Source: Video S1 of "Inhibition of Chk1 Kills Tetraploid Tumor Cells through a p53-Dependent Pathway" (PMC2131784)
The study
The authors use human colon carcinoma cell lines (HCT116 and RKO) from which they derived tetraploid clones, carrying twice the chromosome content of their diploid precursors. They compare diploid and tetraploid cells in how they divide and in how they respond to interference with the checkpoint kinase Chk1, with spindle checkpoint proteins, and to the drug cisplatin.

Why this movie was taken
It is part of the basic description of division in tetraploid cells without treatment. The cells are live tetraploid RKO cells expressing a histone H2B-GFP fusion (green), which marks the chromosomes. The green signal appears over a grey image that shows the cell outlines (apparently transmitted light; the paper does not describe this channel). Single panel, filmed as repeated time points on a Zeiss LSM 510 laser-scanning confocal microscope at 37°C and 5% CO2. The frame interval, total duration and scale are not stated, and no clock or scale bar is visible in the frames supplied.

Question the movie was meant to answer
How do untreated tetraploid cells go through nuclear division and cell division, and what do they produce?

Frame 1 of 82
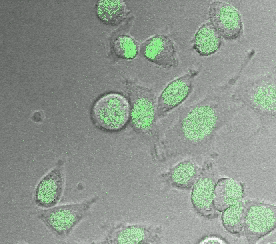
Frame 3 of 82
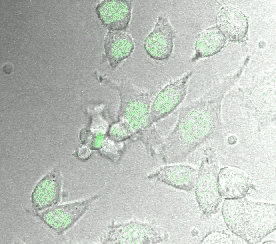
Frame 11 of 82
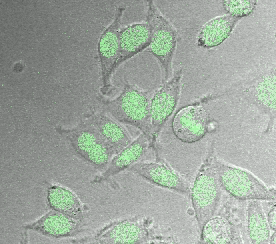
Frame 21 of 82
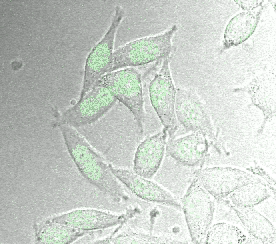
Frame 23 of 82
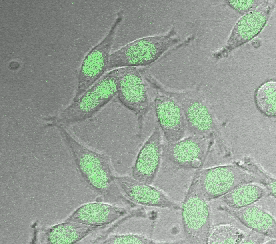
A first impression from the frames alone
A multipolar division's four chromatin masses end as two cells with two nuclei each, and the pairs persist. Seen: a rounded cell blebs, about four H2B-GFP masses appear by frame 8, and by about frame 15 they seem to lie as pairs in two outlines. The upper pair shows a clear gap in frames 31 and 42 and the lower pair keeps a notch to the end. Known: multipolar division of tetraploid cells usually gives unequal, often inviable products, and cytokinesis failure can follow it. Inference: recombining the sets two by two would make the net outcome two-way and could buffer chromosome loss, a possible survival route for tetraploid lineages. One event only, and the two-plus-two outcome could be chance.

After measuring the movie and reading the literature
Four-way division ends as two double-nucleus cells
In one filmed cancer cell with doubled chromosomes, the chromosomes ended up in four nuclei that briefly seemed to lie in three cells, and finished as two cells with two nuclei each.

What cannot be tested comes first: the movie has no membrane, midbody, spindle or chromosome marker, so neither the cause of the pairing nor any benefit from it can be decided. What can be seen is one event among three divisions followed.

A rounded tetraploid RKO cell blebs violently, shows three histone masses around a bright out-of-focus body in frames 4-7, and reveals a fourth nucleus there at frame 8. Both neighbouring nuclei are still present, so all four nuclei come from this cell. The left and bottom sets lie in one outline by frame 8. The other two look like separate cells in about frames 9-12, 24-29 pixels apart with almost no histone signal between them, then approach and share an outline from frame 15. That last step is a visual reading: the grey profile does not reliably separate one cell from two. The nuclei are similar in size and the pair sums differ by about 10%, but this is not a DNA measurement.

Both pairs last to the end. The lower was tracked in frames 15-81, growing from 510 to 756 pixels without dividing. The upper was elongated or split in 28 of 32 sampled frames, with four unusable; it is briefly hidden near frame 73, where its identity is inferred.

The likeliest cause is a multipolar division with incomplete cytokinesis, with regressing furrows or sisters rejoining across bridges. Fusion of separated sisters, or later splitting of a nucleus after a three-way division, remain possible. Protection against chromosome loss and a survival route are untested, and neither product divides.

In one of five other movies (Video S6, Chk1-depleted) four masses gather into two groups, but no outlines show how many cells there are. The tripolar cell of Video S7 keeps three separate nuclei.

The paper reports the ingredients: tetrapolar metaphases, cytokinesis failure and, in this video's legend, furrow regression to one binucleate cell after an "apparently normal mitosis". The legend probably describes this event, without the four sets or the second binucleate cell. Figure 2B row III displays four masses under a binucleation label. Re-fusion after tetra-daughter division, with the same corrective idea, was published for confined HeLa cells (PMC3382600), and polyploid products of tripolar mitosis through cytokinesis failure have been reported (PMC13325660). This is a clear new case of a known kind; what is left is the exact two-plus-two outcome in an unconfined, untreated tetraploid cell, seen once.

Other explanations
1. True fusion of fully separated sisters (about 0.12): U and R look distinct for about four frames, but a thin bridge would be invisible.
2. Three-way or two-way division with later splitting of a nucleus (about 0.12): the fourth nucleus appears in focus only at frame 8; the out-of-focus body in frames 4-7 makes a fourth set more likely.
3. Overlap of separate cells, not shared cytoplasm (about 0.05): each pair stays together through large migrations, but no membrane marker excludes it.
4. A neighbour's nucleus joins (about 0.01): both neighbours accounted for.
Separate question: whether 2+2 is chance. It cannot be tested with one event.

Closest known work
Nearest: PMC3382600 (passages opened): confined HeLa cells; a tetra-daughter division followed by cell fusion at 60 min (Fig. 2d), tri-daughter divisions with re-fusion, and the suggestion that this is a corrective step. Same: multi-daughter division, then re-fusion, same corrective idea. Differs: confinement, HeLa. Left as new: untreated tetraploid RKO cell, two staggered pairings, exactly two binucleate products that persist; I did not see that outcome in the passages read.
PMC13325660 (passages opened): about 75% of one class of spontaneous tripolar-mitosis cells were polyploid, attributed to cytokinesis failure during or after division. Same mechanism; tripolar.
PMC2289843 (passages opened): H2B-GFP multipolar mitoses, including a tetrapolar metaphase giving three nuclei; no pairing into binucleate cells in those passages.
PMC6721694 (passages opened): sister retraction to binucleate cells and cell-pair fusion after heat; spontaneous fusion 0.2-0.4%.
PMC2131784 (source): furrow regression to one binucleate cell.
PMC4891019 and PMC3208627: openings only.

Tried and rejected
Neighbour as nucleus donor: rejected, both persist. The frame 11-14 division as the legend's binucleate cell: rejected, its daughters keep single nuclei; the lower one lies against a neighbour and later separates. Grey edge profile as proof of membrane loss: not discriminating. Automatic tracking of the upper pair and controls: failed, replaced by hand-seeded measurement. Histone signal as DNA content: too rough, the overlay's green falls as the transmitted image brightens.

